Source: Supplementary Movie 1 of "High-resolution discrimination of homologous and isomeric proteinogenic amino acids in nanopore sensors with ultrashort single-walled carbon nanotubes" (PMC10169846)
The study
The authors insert single ultrashort carbon nanotubes (about 5-10 nm long, about 1.2 nm wide) into artificial lipid bilayers as nanopores, and study how ions and small molecules pass through them, compared with two protein pores. No cells are involved.

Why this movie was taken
It is the optical recording for the carbon nanotube pore; Movies 2 and 3 are for the protein pores MspA and αHL. A water droplet touches an agarose gel across a lipid bilayer, imaged by TIRF microscopy (100x objective, 488 nm laser). The gel holds 0.75 M CaCl2; the droplet holds Fluo-4 (25 µM), a dye that brightens on binding calcium, and the nucleotide dTTP (1.0 mM). The matching figure used +80 mV. Single panel; the blue-green colour scale is not explained. The paper gives a 7.1 × 7.1 µm region and 20 ms camera frames for this imaging; the movie has no clock or scale bar, and its playback speed is not stated.

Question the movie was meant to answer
Where in the field does Fluo-4 signal appear, if anywhere, and how does its intensity behave over time with dTTP present?

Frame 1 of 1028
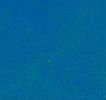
This is a cell-free membrane: a lipid bilayer separates a calcium-rich agarose gel from a droplet holding Fluo-4 and dTTP. Intact lipid is a strong barrier to Ca²⁺, so the ion should cross mainly where a carbon nanotube, just long enough to span the bilayer, makes a water-filled path. Calcium that gets through, driven by its steep gradient and probably helped by the applied voltage, would bind Fluo-4 at the pore exit. TIRF excites only a thin layer of solution near the membrane, so one conducting pore should appear as a fixed, diffuse spot, far wider than the tube because it reports the calcium-bound dye spreading from the mouth.

The experiment tests whether dTTP, a negatively charged nucleotide, disturbs that flux. If a molecule enters and obstructs the tube, the spot should dim briefly and recover when it leaves.

At this moment the membrane shows no convincing calcium entry. Fluo-4 signal is low and nearly even, with only faint mottling and one weak speck too small and too close to the noise to call a pore. The bilayer therefore seems largely sealed here, but a single frame cannot distinguish an absent pore from a blocked one or a flux too weak to detect.

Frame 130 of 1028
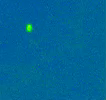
Calcium is now crossing the bilayer at one fixed site, and the flow is unsteady almost from the start. Fluo-4 there rises above background within the first seven frames, then flickers repeatedly between near-background and a clear spot, holding a fairly steady intermediate level only once, for about a dozen frames. It sinks to a trace just before the end and jumps within two frames to its brightest of the interval. The surrounding membrane stays dark throughout, so the lipid remains sealed and a change in the laser is unlikely. Calcium and bound dye disperse from a pore mouth within milliseconds, so the spot should follow the flux closely; the dim spells mean less calcium is getting through, and each return at the same place points to one persistent pore, probably a single nanotube.

Reversible obstruction by dTTP would fit, but so would lipid or tube movement at the mouth, unstable water filling inside the tube, or a voltage change. The first frame already holds a very faint patch at this site, so the pore may have been present but barely conducting. The speck I noted lies elsewhere, stays faint in the same place and shows none of these openings.

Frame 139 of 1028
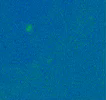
The pore conducts strongly for most of this interval, then calcium entry drops sharply without stopping. Fluo-4 at the site holds bright, with a slight rise and then a modest decline, and loses most of its signal within the last three frames while the surrounding membrane stays unchanged. Slow plugging or depletion of dye would more likely give a long fade, so this looks like an abrupt fall in conductance.

One dTTP lodging in a tube about 1.2 nm wide could do this, since a nucleotide is nearly as wide as the bore. dTTP also binds calcium, but its steady presence throughout the droplet would not by itself cause a sudden drop. The remaining weak signal could mean incomplete blockage, or open and blocked moments averaged within one exposure; tube or lipid rearrangement remains possible.

A very faint patch recurs at a second fixed place, perhaps a barely conducting pore, but it is close to noise.

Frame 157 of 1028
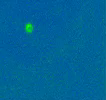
The pore reopens, loses conductance again, then recovers strongly, so the earlier drop was reversible. Fluo-4 climbs within four frames to a bright spot, falls over the next six to a dim level lasting about three frames, and rebounds unevenly to end bright. The first reopening is brief but carries about as much total signal as the last.

The final spot is wider, about 0.46 µm across against 0.36 µm earlier if the field spans 7.1 µm, and it has not moved. Because it is wider without being stronger, greater calcium flux does not explain the spread; a slight focus shift is likelier. Its dim centre is probably a display or compression effect, not the tube's bore.

Repeated drops and rebounds at one site argue against bleaching or permanent plugging and fit a molecule, perhaps dTTP, entering and leaving. The intermediate levels could be rapid blocking averaged within an exposure, a partly conducting state, or two tubes too close to resolve. Without a dTTP-free comparison, spontaneous gating remains possible.

The second faint patch stays where it was and varies only randomly, so it is more likely a camera pattern than a conducting pore.

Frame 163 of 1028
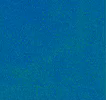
The pore has stopped giving any detectable calcium signal. Its flux eases slightly at first, with Fluo-4 still forming a strong but widened spot at the same site, and then the whole signal disappears within about two frames, leaving almost nothing above the even background. Earlier drops left a dim spot, so this is a deeper loss. The surrounding membrane stays equally dark, showing no general leak, and no spot appears elsewhere, so the tube has not simply drifted to another part of the field while conducting.

A dTTP molecule that obstructs the tube throughout the exposure could produce this, whereas the earlier dim states may have mixed open and blocked moments. Loss of the continuous water path, lipid covering a mouth, the tube leaving or tilting in the bilayer, or a voltage change would look the same. The spot stays unusually wide, about 0.4-0.5 µm, until it vanishes, so a focus shift may also have contributed. Reappearance at this exact place would favour reversible closure over loss of the tube; darkness alone cannot decide.

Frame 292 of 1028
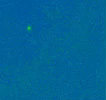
The pore stays dark for about 18 frames, roughly 0.36 s at 20 ms each, then reopens and keeps passing calcium at changing rates. Fluo-4 returns at the earlier site as a dim, broad spot, reaches its brightest about a dozen frames later, collapses to a weak level for some 45 frames, and then recovers only to a modest, unsteady level that it still holds at the end. The rest of the membrane remains dark. This favours reversible closure of one retained nanotube over its loss, and argues against irreversible bleaching or lasting dye depletion.

Transient dTTP obstruction remains plausible: a longer or deeper block could erase the spot, and rapid entry and exit within an exposure could leave a weak average. Intermittent water filling, lipid movement at the mouth or voltage changes also fit.

Once reopened, the spot is only about 0.2-0.25 µm across, against about 0.36 µm before the dark gap, even at similar total signal. Conductance alone would not sharpen it; a focus change during the gap probably did, and may have helped to hide the spot. Width and peak brightness therefore cannot rank conductance across the gap.

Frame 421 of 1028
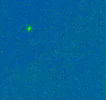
The same pore enters its most conductive stretch of this interval, falls into a long, weakly conducting state, then reopens briefly. Fluo-4 strengthens unevenly to a compact, intense spot, flickers more than twofold while it stays bright, and drops over about six frames to just above background. It remains there for nearly 60 frames and turns bright again only shortly before the end, at the unchanged site. The rest of the membrane stays dark, so the lipid is still sealed and the tube still in place.

The dim state lasts more than a second at 20 ms per frame, with no reopening longer than a frame, so it is a lasting, incomplete block rather than a brief flicker. A dTTP held in the tube while some Ca²⁺ slips past would fit, as would repeated rapid binding averaged within each exposure.

The bright levels differ too, so a simple open-or-blocked pore, fully resolved in each exposure, does not explain them. Unresolved brief blocks, a second tube nearby, or slow changes in tube water or lipid at the mouth could add these levels; dTTP remains only a candidate.

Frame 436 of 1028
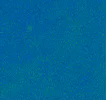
The pore nearly stops passing calcium twice in this short interval, with only a partial reopening between. Fluo-4 at the fixed site drops from bright through an intermediate level to almost background, stays barely detectable in the next sample, recovers to a moderate spot for two samples, then fades to a faint trace. The surrounding lipid stays dark, so each change arises at this one pore.

The moderate level repeats, so a single exposure catching the pore mid-switch cannot explain it alone; a partly conducting state or rapid blocking averaged by the camera fits better. The near-background levels also blur the line I drew between dim and fully closed states, since a weak residual flux could fall below detection.

Unhindered, dTTP would diffuse through a 10 nm tube in far less than a 20 ms exposure. If single dTTP molecules cause these lasting dim spells, they must probably be held in the bore or at its mouth; repeated rapid entries or spontaneous gating remain alternatives.

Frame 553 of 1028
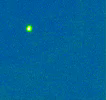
The pore stays in a weakly conducting state for about 80 frames, broken by brief partial openings, then reopens to strong but flickering calcium entry. Fluo-4 at the fixed site mostly sits at a trace, and at least five times it rises to a faint or modest spot for no more than about three frames. It then jumps to bright within two frames, falls back just as fast, and from about ten frames later stays bright, varying about twofold and ending at its strongest. The surrounding bilayer stays dark. Such full recovery shows that the tube kept its place and could still conduct strongly.

The trace recurs where the bright spot later forms, so a small calcium leak probably persists, and the brief openings show that the block is interrupted rather than fixed. A prolonged dTTP block would need something to hold the molecule. Cut nanotube ends commonly carry carboxyl groups, as in nanotube porins cut by sonication (PMC7368039), and Ca²⁺ might bridge these to the nucleotide's phosphates; this is a guess. Repeated binding or spontaneous gating remains possible.

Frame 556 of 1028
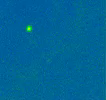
The pore loses part of its calcium flow soon after reaching its strong state, then begins to regain it without closing. Fluo-4 at the fixed site falls from very bright to moderate within two frames and is somewhat brighter one frame later, still well short of where it started. The membrane around it stays unchanged, so the change arises at the pore.

Calcium-bound dye disperses within milliseconds, so the moderate signal is probably continuing flux rather than leftover dye. Unlike the long, near-background spells before, this dip is shallow and brief. If each movie frame is one 20 ms exposure, blocks shorter than an exposure could lower the average this way: dTTP entering and leaving several times, or one event covering part of the exposure. A partly conducting state or spontaneous gating would look the same, and the last small rise alone could be ordinary flux noise.

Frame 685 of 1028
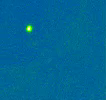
The pore first regains strong conduction and passes its greatest calcium flow so far, then collapses into a long weak state and reopens twice. Fluo-4 at the fixed site brightens within a few frames, eases by half, surges for less than four frames to an exceptionally bright spot, and is dim four frames after that peak. It stays dim and uneven for about 70 frames, close to background for some 16 of them, opens strongly for about eight frames, drops back for about a dozen, and then remains strongly bright for the last 16. The surrounding bilayer stays dark. The small rise I noted last time therefore did lead to a recovery, though a short one.

The weak levels differ from one another, so a single fixed block with a constant leak does not explain them well. A pore blocked most of the time but opening briefly, for a different fraction of each exposure, fits better; dTTP binding repeatedly could do this, as could spontaneous gating or several partial states. The surge shows that the usual bright level is not always the maximum, perhaps because that level already averages unresolved brief blocks.

The strong return this late shows that the calcium gradient, usable dye and tube all persist, so the weak spells are not progressive run-down.

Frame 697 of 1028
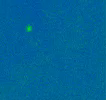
The pore stays mostly in its strong conducting state, with one short dip, and then loses much of its calcium flow abruptly. Fluo-4 at the fixed site drops to a moderate level, is bright again two frames later and stays so in four successive samples with only a slight decline, then falls sharply within the last two frames to a weak spot still above background. The surrounding bilayer stays dark.

The near-steady bright run suggests a preferred open level, so the pore is not always flickering too fast for the camera. The dip lasts under four frames, less than 80 ms if each is one 20 ms exposure, whereas earlier low spells seemed much longer, though those wider samples could hide reopenings. A short stay of dTTP at the mouth or in the bore, and longer or repeated binding, could give both. Spontaneous gating fits too, and the final drop cannot yet be assigned to either kind.

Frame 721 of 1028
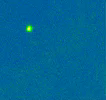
The pore flickers rapidly for about half of this interval, then settles into strong calcium entry. Fluo-4 at the fixed site is back near its bright level within two frames, eases and brightens again, drops to its weakest, and returns within two frames. After one more shallow dip it climbs to very bright and stays so, with a slight decline at the end. The bilayer around it stays dark.

The drop I left unassigned lasted under four frames, less than 80 ms if each is one 20 ms exposure, and so did the next deep dip. With the pore bright in between, this is a cluster of brief closures rather than one long block, and the intermediate levels could be exposures shared between open and closed moments. Switching between partial states also fits.

At 1 mM, diffusion alone should bring dTTP to a mouth this small roughly 10⁵–10⁶ times per second. If dTTP causes these closures, almost all encounters must fail to enter or bind lastingly; spontaneous gating remains possible.

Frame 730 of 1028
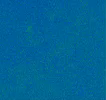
The pore holds its strong conducting state for at least six more frames and then almost stops passing calcium. Fluo-4 at the fixed site dips slightly, recovers to its brightest of the interval and eases a little, then within two frames falls to a trace at the detection limit and stays there in the next frame. The bilayer stays evenly dark.

So deep a loss in 40 ms or less, if each frame is one 20 ms exposure, weakens my idea of two unresolved tubes: independent tubes would rarely shut together. One tube carrying nearly all the flux is simpler, although a voltage change could silence both. A dTTP held in the bore could block the path this completely, as could a break in its water column or lipid covering a mouth.

The trace has almost the same shape in both last frames and directly follows a bright one, so part of it may be video compression residue. A compact faint spot also lingered through earlier low spells lasting dozens of frames, when residue should have cleared, so a small leak through the closed pore remains likely.

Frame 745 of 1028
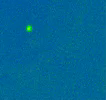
The pore recovers from its near-complete closure within three frames, passes its strongest calcium flow of the interval, dips briefly, then conducts strongly and nearly steadily. Fluo-4 at the same site jumps from the trace to very bright, falls to a moderate level two frames later, is bright again after two more, and then holds with only a slight decline. The bilayer stays dark.

That closure lasted under about six frames, less than 120 ms if each is one 20 ms exposure, so a deep block need not be long. The shallow dip could then be the same kind of event filling only part of an exposure; my earlier contrast between shallow, brief dips and deep, long spells was too sharp. A single dTTP held briefly would fit both, as would spontaneous gating.

The plateau stays below the first peak. Local dye exchanges within milliseconds, so slow depletion is unlikely; unresolved brief blocks or slightly different open levels are likelier.

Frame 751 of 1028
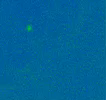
The pore shuts almost completely between two consecutive frames and partly regains calcium entry within the next three. Fluo-4 at the fixed site eases slightly while still strong, falls in one frame to a faint remnant, and then returns at a moderate level, while the surrounding bilayer stays dark. This is the sharpest loss resolved so far, within about 20 ms if each frame is one exposure. It supports the assumption that bound dye clears quickly enough for the spot to track flux, and it argues against gradual plugging.

A single all-or-none block, such as one dTTP becoming held in the tube, could explain both weaker levels: the faint frame would include a short open period before the block, and the moderate one a reopening partway through. A small leak or a partly conducting state fits equally well, as does spontaneous gating. If the last level is only a mid-exposure reopening, the next frame should be bright; a sustained moderate level would favour partial conduction or rapid blocking.

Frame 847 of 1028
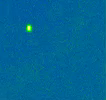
The pore passes little calcium for most of this interval, then reopens in two clear steps. Fluo-4 at the fixed site wavers between weak and moderate for a few frames, sinks to a low level broken by brief partial openings, and lies at a trace for about 20 frames. It then jumps to an intermediate level, holds nearly steady there for about 16 frames, and roughly doubles within two frames at the end; the bilayer stays dark. The moderate level I asked about comes and goes without a bright frame, which favours partial conduction or rapid blocking over a single reopening partway through an exposure.

The low stretch lasts about 75 frames, 1.5 s at 20 ms each, with no full reopening. Its uneven levels fit many brief blocks better than one steady one.

The intermediate plateau lasts about 0.3 s, too steady for slow random flicker. A partly conducting tube, perhaps with something held in it, or blocking much faster than the exposure would give it. The doubling could mean release of that obstruction, or a second tube opening at the same place, though the display scale may not be linear. Long low stretches and runs of strong conduction hint that the pore shifts between modes, perhaps through a slower change in charge or lipid at the mouth; chance clustering remains possible.

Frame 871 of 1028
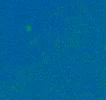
The pore closes almost fully within its strong conducting period, reopens, and then falls back to weak calcium entry. Fluo-4 at the fixed site stays bright at first, drops to a trace, returns bright four frames later, eases, and then falls to another trace before strengthening slightly; the bilayer stays dark. The first closure lasted under eight frames, or less than 160 ms at 20 ms each, so the conducting modes I proposed are not cleanly separated. One dTTP held briefly, or one gating event, could interrupt a mostly open pore.

Each of the four bright samples is weaker than the one before, even across the closure. If local calcium or dye were running down, the pause should have let it recover, so unresolved brief blocks or a slowly changing open level are likelier, though four samples may fall in order by chance. The last weak spot grew from the trace, which residue from video compression would not readily explain, so some calcium is probably crossing again.

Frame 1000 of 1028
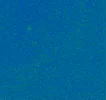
The pore stays weak for about 90 frames, reopens to fairly strong flow for a short time, and is almost shut again by the end. Fluo-4 at the fixed site flickers between a trace and, briefly, a modest spot, then fades almost to background for about 30 frames. It returns unevenly over several frames to a bright spot lasting about 20 frames, and dwindles over the next few to a faint one. The bilayer stays dark.

The low stretch lasts about 1.8 s at 20 ms each, with no full reopening. Brief partial openings interrupt its first part, so it is not a smooth clogging, and the recovery shows that the change is reversible. Uneven brief blocks that become rarer or more complete would fit.

If the field drives Ca²⁺ into the droplet, it should also draw anionic dTTP into the tube against that flow. There, high calcium would bind the phosphates and weaken that pull, probably prolonging a stay. Spontaneous gating remains possible without a dTTP-free control.

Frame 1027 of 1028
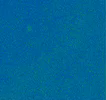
The pore stays in a weakly conducting, unsteady state to the end of the recording, with no full reopening in these samples. Fluo-4 at the fixed site sinks to a trace, strengthens slightly, fades, rises to a modest spot, nearly disappears, and ends faint but visible; the bilayer stays dark. The low spell therefore lasts at least 27 frames, about half a second at 20 ms each, unless brief reopenings were missed. Because the weak spot grows as well as fades, some calcium is probably still crossing, and a single fixed block fits poorly. Repeated blocks with short openings, or switching among partial states, fit better.

Across the movie, one retained site carries essentially all the detectable calcium and switches reversibly, as expected for a single nanotube. dTTP held briefly in the bore or at its mouth could cause this, but only a dTTP-free comparison can separate that from spontaneous gating, and a faster ionic-current record could show whether the weak levels are averaged flicker. Since earlier low spells recovered, this last one need not be permanent.

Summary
A lipid bilayer blocks calcium, while a nanotube offers a narrow water path from the calcium-rich gel to the droplet, where Fluo-4 binds arriving ions and reports the flux. I assume one 20 ms exposure per movie frame, about 20.6 s in all.

One site carries essentially all the detectable calcium. It shows only a faint patch in frame 1, conducts weakly by frame 7 and gives a clear, flickering spot by frames 19–29 (0.4–0.6 s). It goes dark at frames 163–179 (3.3–3.6 s), reopens at 181, and then alternates between low stretches and bright, flickering ones. Strong conduction comes mainly near frames 321–351, 529–571, 669–745 and 847–865, and flux is brightest at frame 569. Low stretches last about 1.1–1.9 s (frames 357–413, 437–515, 749–825 and 867–959), with only brief or partial openings. Individual closures within bright runs last under 80 ms (frames 697, 705 and 729). Flux is weak at frame 1027.

Repeated recovery argues for reversible obstruction or gating of one retained pore. Brief dTTP blocks are plausible, and the authors' caption attributes the blinking to them, but this movie alone does not prove it.

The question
The movie answers this clearly for location and fluctuation, but only partly for dTTP's role. Fluo-4 signal appears at one fixed, off-centre site, about 0.2–0.35 µm wide at half height if the frame spans 7.1 µm. It fluctuates repeatedly and reversibly between near-background, weak, intermediate and strong levels, often within two frames. The bilayer elsewhere shows no general leak. A second, very faint speck stays in one place throughout but never opens and does not follow the pore, so it is probably a camera pattern. The spot is wider before the dark gap at 163–179 than after it, so a focus change may have contributed to that gap. The MspA and αHL movies also contain dTTP and also flicker, so no dTTP-free recording is available to assign the changes.

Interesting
The pore stays put, within about 0.04 µm over the recording. Nanotube porins on mica mostly diffuse below 0.001 µm²/s, slowed by the surface (PMC7368039), but even that rate would carry a tube about 0.3 µm in 20 s. In another droplet bilayer, assembling protein pores slowed sharply, probably because an inserted part caught on the agarose (PMC10086847). The protein-pore spots in the companion movies also stay put, so gel contact is a likelier cause than anything special to nanotubes, unless the movies were motion-corrected. Softer gels or polymer cushions would test it.

The pore shows closures under 80 ms and low stretches above one second. Two kinds of block, or a slow change in the tube mouth, could produce this. The pattern is clear, its cause uncertain. Dwell times across dTTP concentrations including zero, and across voltages, would test it.

Open levels differ: a nearly steady intermediate level (frames 829–845) doubles in brightness at frame 847. In another pore, Fluo-8 brightness rose linearly with voltage (PMC10086847), so such levels may report real conductances, although this display scale is unexplained. Partial obstruction, unresolved flicker or a second tube could cause them. Simultaneous fast ionic-current recording would separate these.

